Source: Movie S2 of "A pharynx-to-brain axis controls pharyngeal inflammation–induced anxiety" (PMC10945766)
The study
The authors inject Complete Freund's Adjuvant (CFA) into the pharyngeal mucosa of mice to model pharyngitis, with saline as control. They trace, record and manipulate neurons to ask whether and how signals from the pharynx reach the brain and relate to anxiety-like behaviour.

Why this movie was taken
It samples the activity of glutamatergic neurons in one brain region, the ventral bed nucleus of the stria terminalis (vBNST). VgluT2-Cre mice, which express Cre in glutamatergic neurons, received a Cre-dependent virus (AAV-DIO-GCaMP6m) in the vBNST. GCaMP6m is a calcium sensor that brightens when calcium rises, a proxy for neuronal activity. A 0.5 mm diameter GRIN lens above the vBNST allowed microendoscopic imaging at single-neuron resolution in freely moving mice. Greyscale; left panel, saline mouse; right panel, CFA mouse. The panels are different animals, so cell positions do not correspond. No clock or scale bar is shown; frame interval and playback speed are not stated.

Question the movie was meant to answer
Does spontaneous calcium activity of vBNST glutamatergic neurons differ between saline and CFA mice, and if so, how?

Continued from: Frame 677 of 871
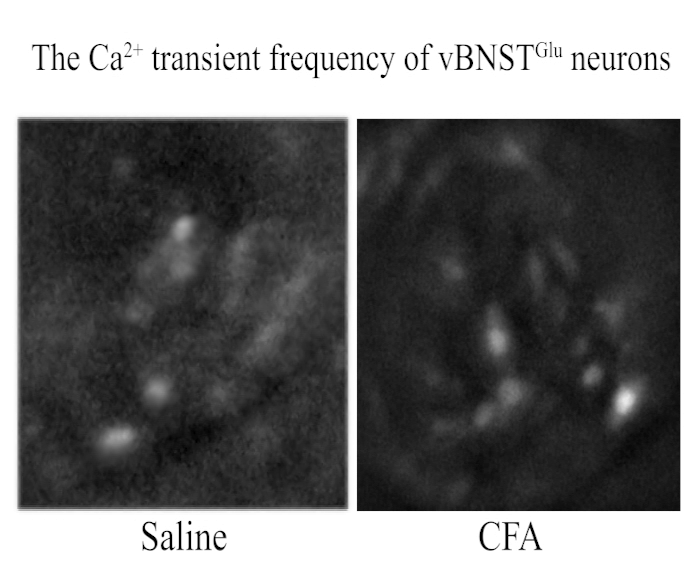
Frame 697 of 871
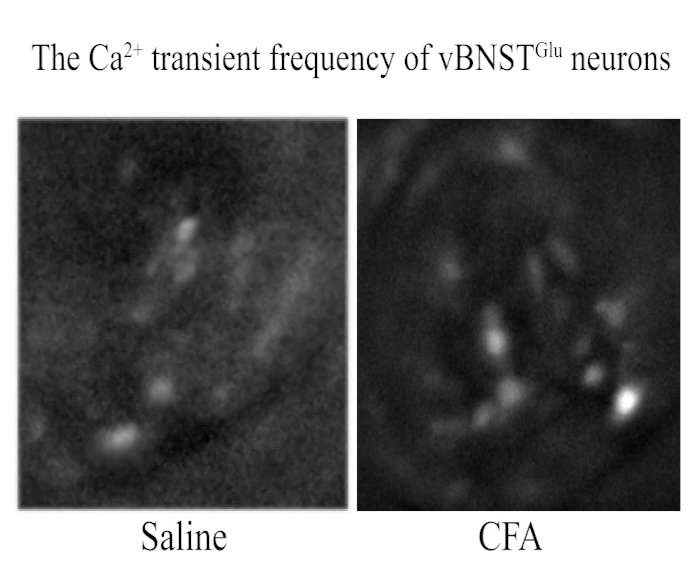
The saline vBNST glutamatergic neuron near the edge probably takes in calcium again, giving that cell a second, smaller candidate transient. It doubles within about eight frames midway through the interval, while the elongated and compact somata soften and dim slightly, and it then stays up. The rise is about a third of its first. The cell lies too far inside the border for the slight drift to uncover it, but it brightens while the tissue is moving back from a sideways shift, and its first rise also began with such a shift. A tilt that favours this corner is therefore possible, as is firing linked to the animal's movement. The haze below the upper bright soma condenses into a small body again, with a hint of a ring, and the diffuse band resolves into a straighter strand, probably GCaMP6m-filled processes entering focus.

In the CFA mouse, the brightest neuron becomes brighter and rounder midway and stays so. The dim cell above it, the lower cluster and the elongated central cell gain at about the same time, so refocusing explains this better than calcium entry. The saline animal may be gaining an event.

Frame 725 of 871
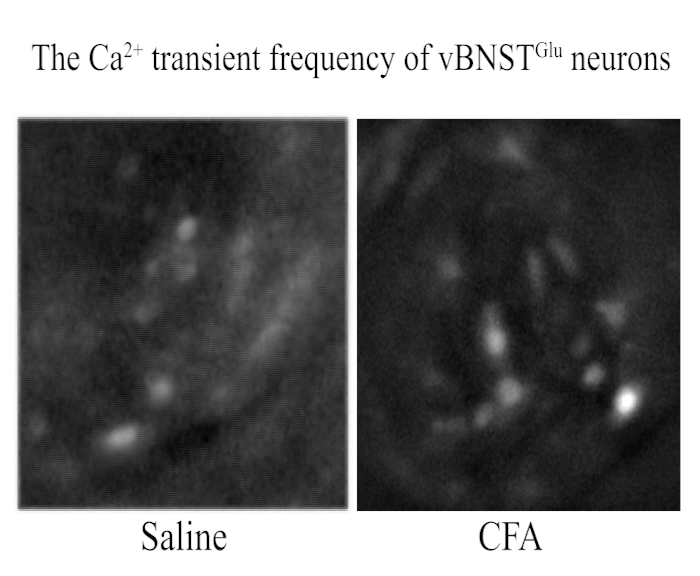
The saline vBNST edge neuron fades slowly from its second rise, and the upper bright soma also declines, while a brief movement disturbs the CFA animal's tissue. The edge cell loses roughly a tenth to a fifth and the upper soma about a seventh, but the elongated and compact somata stay level. The upper soma's outline remains sharp as it fades, which fits calcium clearance better than defocus, although a lasting tilt could still contribute. The strands of the diffuse band vary slightly in definition. The small body below the upper soma looks ring-like repeatedly, making nuclear exclusion of GCaMP6m somewhat more plausible there, though overlapping processes could look similar.

Late in the interval the CFA somata blur together: the slender pair almost vanishes, the lower cluster merges into a smear and even the brightest neuron stretches sideways, before all regain their outlines almost at once. Neurons clearing calcium would not smear in this way or recover so fast, so the CFA field also moves enough to mimic shared activity. The brightest neuron returns to nearly its previous intensity, giving no sign of a burst and decay. No new event starts in either animal.

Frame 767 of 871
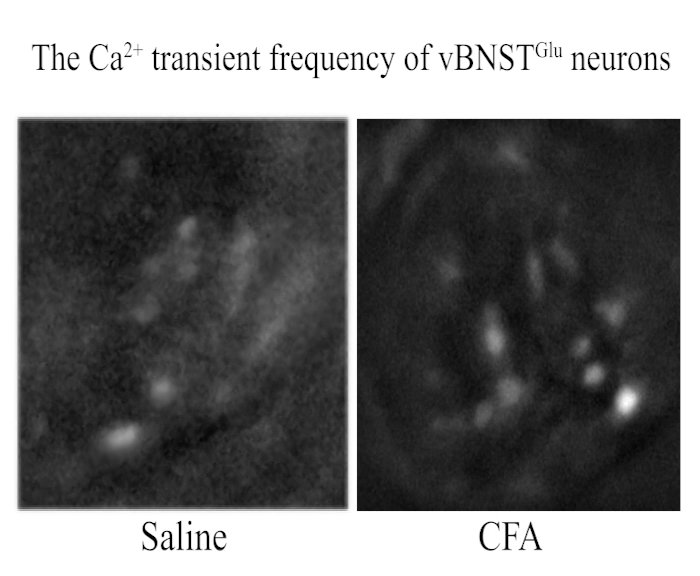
The small CFA vBNST glutamatergic neuron above the round soma probably takes in calcium again, making it the best candidate for renewed activity in that animal since its earlier transient. It wavers, then jumps by about half within some eight frames around two thirds of the way through, and stays up, slightly below its peak, at the end. So quick an onset suits a burst of firing followed by continued activity or slow clearance. The round soma, the dim cell above the brightest neuron and one slender cell also gain at that time, so a tilt probably contributes. The round soma keeps rising, while the lower cluster ends about a quarter weaker and the brightest neuron gains nothing. In an earlier tilt that favoured the same dim cell, the small soma did not brighten, which supports real calcium entry now. Brief dimming across the CFA field recovers quickly and fits movement.

In the saline mouse, the upper bright soma fades by a further fifth with its outline still sharp, and the edge cell also declines, while the elongated and compact somata hold. Slow calcium clearance in both would look like this, though lasting tilt remains possible for the upper soma. The CFA animal may be gaining an event.

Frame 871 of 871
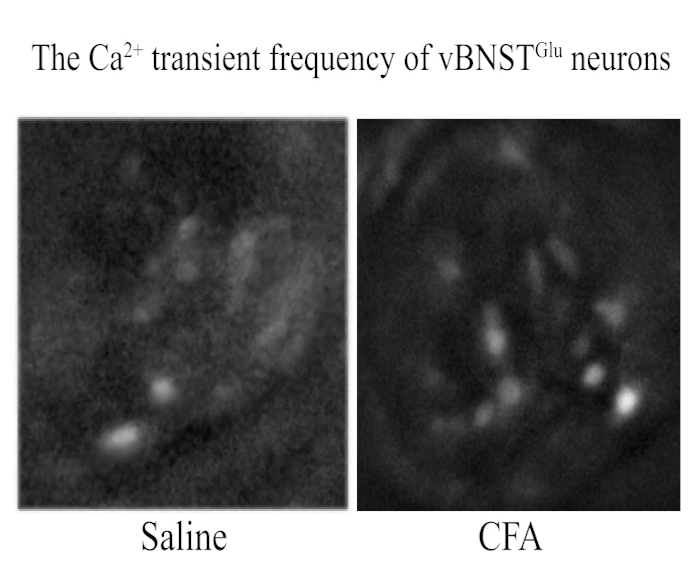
The small CFA vBNST glutamatergic neuron above the round soma now clears the calcium it gained in the last interval, completing its second candidate transient. It holds a partly faded plateau, brightens again slightly about halfway through, then fades to a faint body. The second bump could be another burst, but the round soma, the dim cell and the brightest neuron recover from a brief shared dip at the same time, so it may only be focus. The later fade is more selective: the lower cluster keeps its definition, the brightest neuron stays intense and the round soma ends bright. That fits extrusion and buffering of calcium after a run of firing better than focus loss. The round soma does not fall with it, so joint activity remains uncertain.

In the saline mouse, the edge cell finishes fading to its quiet level. The compact soma gains about a quarter and the elongated one about a tenth, while the upper bright soma dims further and the band separates into curved strands, again suggesting tilt.

By eye, the small CFA cell and the saline edge cell each give two candidate events, so these films show no clear excess in the CFA mouse; motion-corrected traces from many neurons and animals are needed.

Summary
Glutamatergic vBNST neurons admit calcium when they fire. GCaMP6m reports each burst as a rise, then a slower fade as calcium is cleared. Other work implicates the BNST in stress responses and anxiety-like behaviour (PMC9870318); the movie samples only local activity. No clock is shown, so times are frame numbers.

Most cells in both mice lack a selective rise and fade, compatible with silence or tonic firing. A saline cell near the field edge began rising at about 139, peaked near 175 at several times its starting level and faded until about 350. It doubled again at 681–689, about a third as strongly, and faded by about 800. In the CFA mouse, a small soma brightened from about 160, peaked near 193 and faded by about 240. It jumped by half at 745–751, stayed up until about 830 and faded by 860. Shared changes fit tissue leaving and re-entering focus: saline at 183–215 and 641–671, CFA at 159 and 717. The upper bright saline soma gained more than its neighbours by 683 and faded by about 790 with a sharp outline. This may be a slow transient, but it began during a tissue shift and ended below its starting level, so I do not count it.

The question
The movie does not show a difference. I count two candidate transients in the CFA mouse, both from one small soma, and two in the saline mouse, both from the edge cell, which also gave the largest rise. Four events from two cells establish neither an increase nor equality. In the paper's other movie, of NTS noradrenergic neurons with the same sensor, many cells rise steeply without their neighbours, some several-fold; few cells here do anything similar. The CFA field contains more distinct, brighter cells throughout, which could reflect expression, focus or lens placement. In one-photon microendoscopy, out-of-focus signal and focal drift fluctuate on timescales similar to neuronal signals (PMC5871355), so weak events may be hidden or mimicked. Motion-corrected, background-separated traces from many cells and animals are needed.

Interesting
1. Both rises of the saline edge cell began around the two largest sideways shifts of the tissue, at about 139 and 683. The first kept growing after the shift ended, so displacement alone does not explain it. Its firing may be linked to the animal's movement, or a tilt may favour that corner. Confidence is low to moderate; synchronised behaviour video and a calcium-insensitive reference fluorophore would separate these.

2. The small and round CFA somata both brightened near 189 and again after 745, but the round one lagged the second time and had not faded by 871. They may share input yet clear calcium differently. Confidence is low: the small soma's trace resembles that of another dim neighbour just as closely, so a local tilt could contribute. Demixed traces, then paired slice recordings, would test this.

3. The brightest CFA neuron stayed intense throughout, and its changes mostly matched shared focal changes. It reaches the top of the display range in about half the frames, so further calcium rises could be hidden. High sensor content and tonic firing remain possible. I am confident of the persistence, not the cause; unclipped recordings and cell-attached recording would help.

4. The compact saline soma is brighter at 501 and 871 than at 1 or 189, which could mean slowly rising tonic activity. Confidence is low, because its slow changes closely follow those of the elongated soma, suggesting a shared depth drift. Multi-plane imaging would test this.

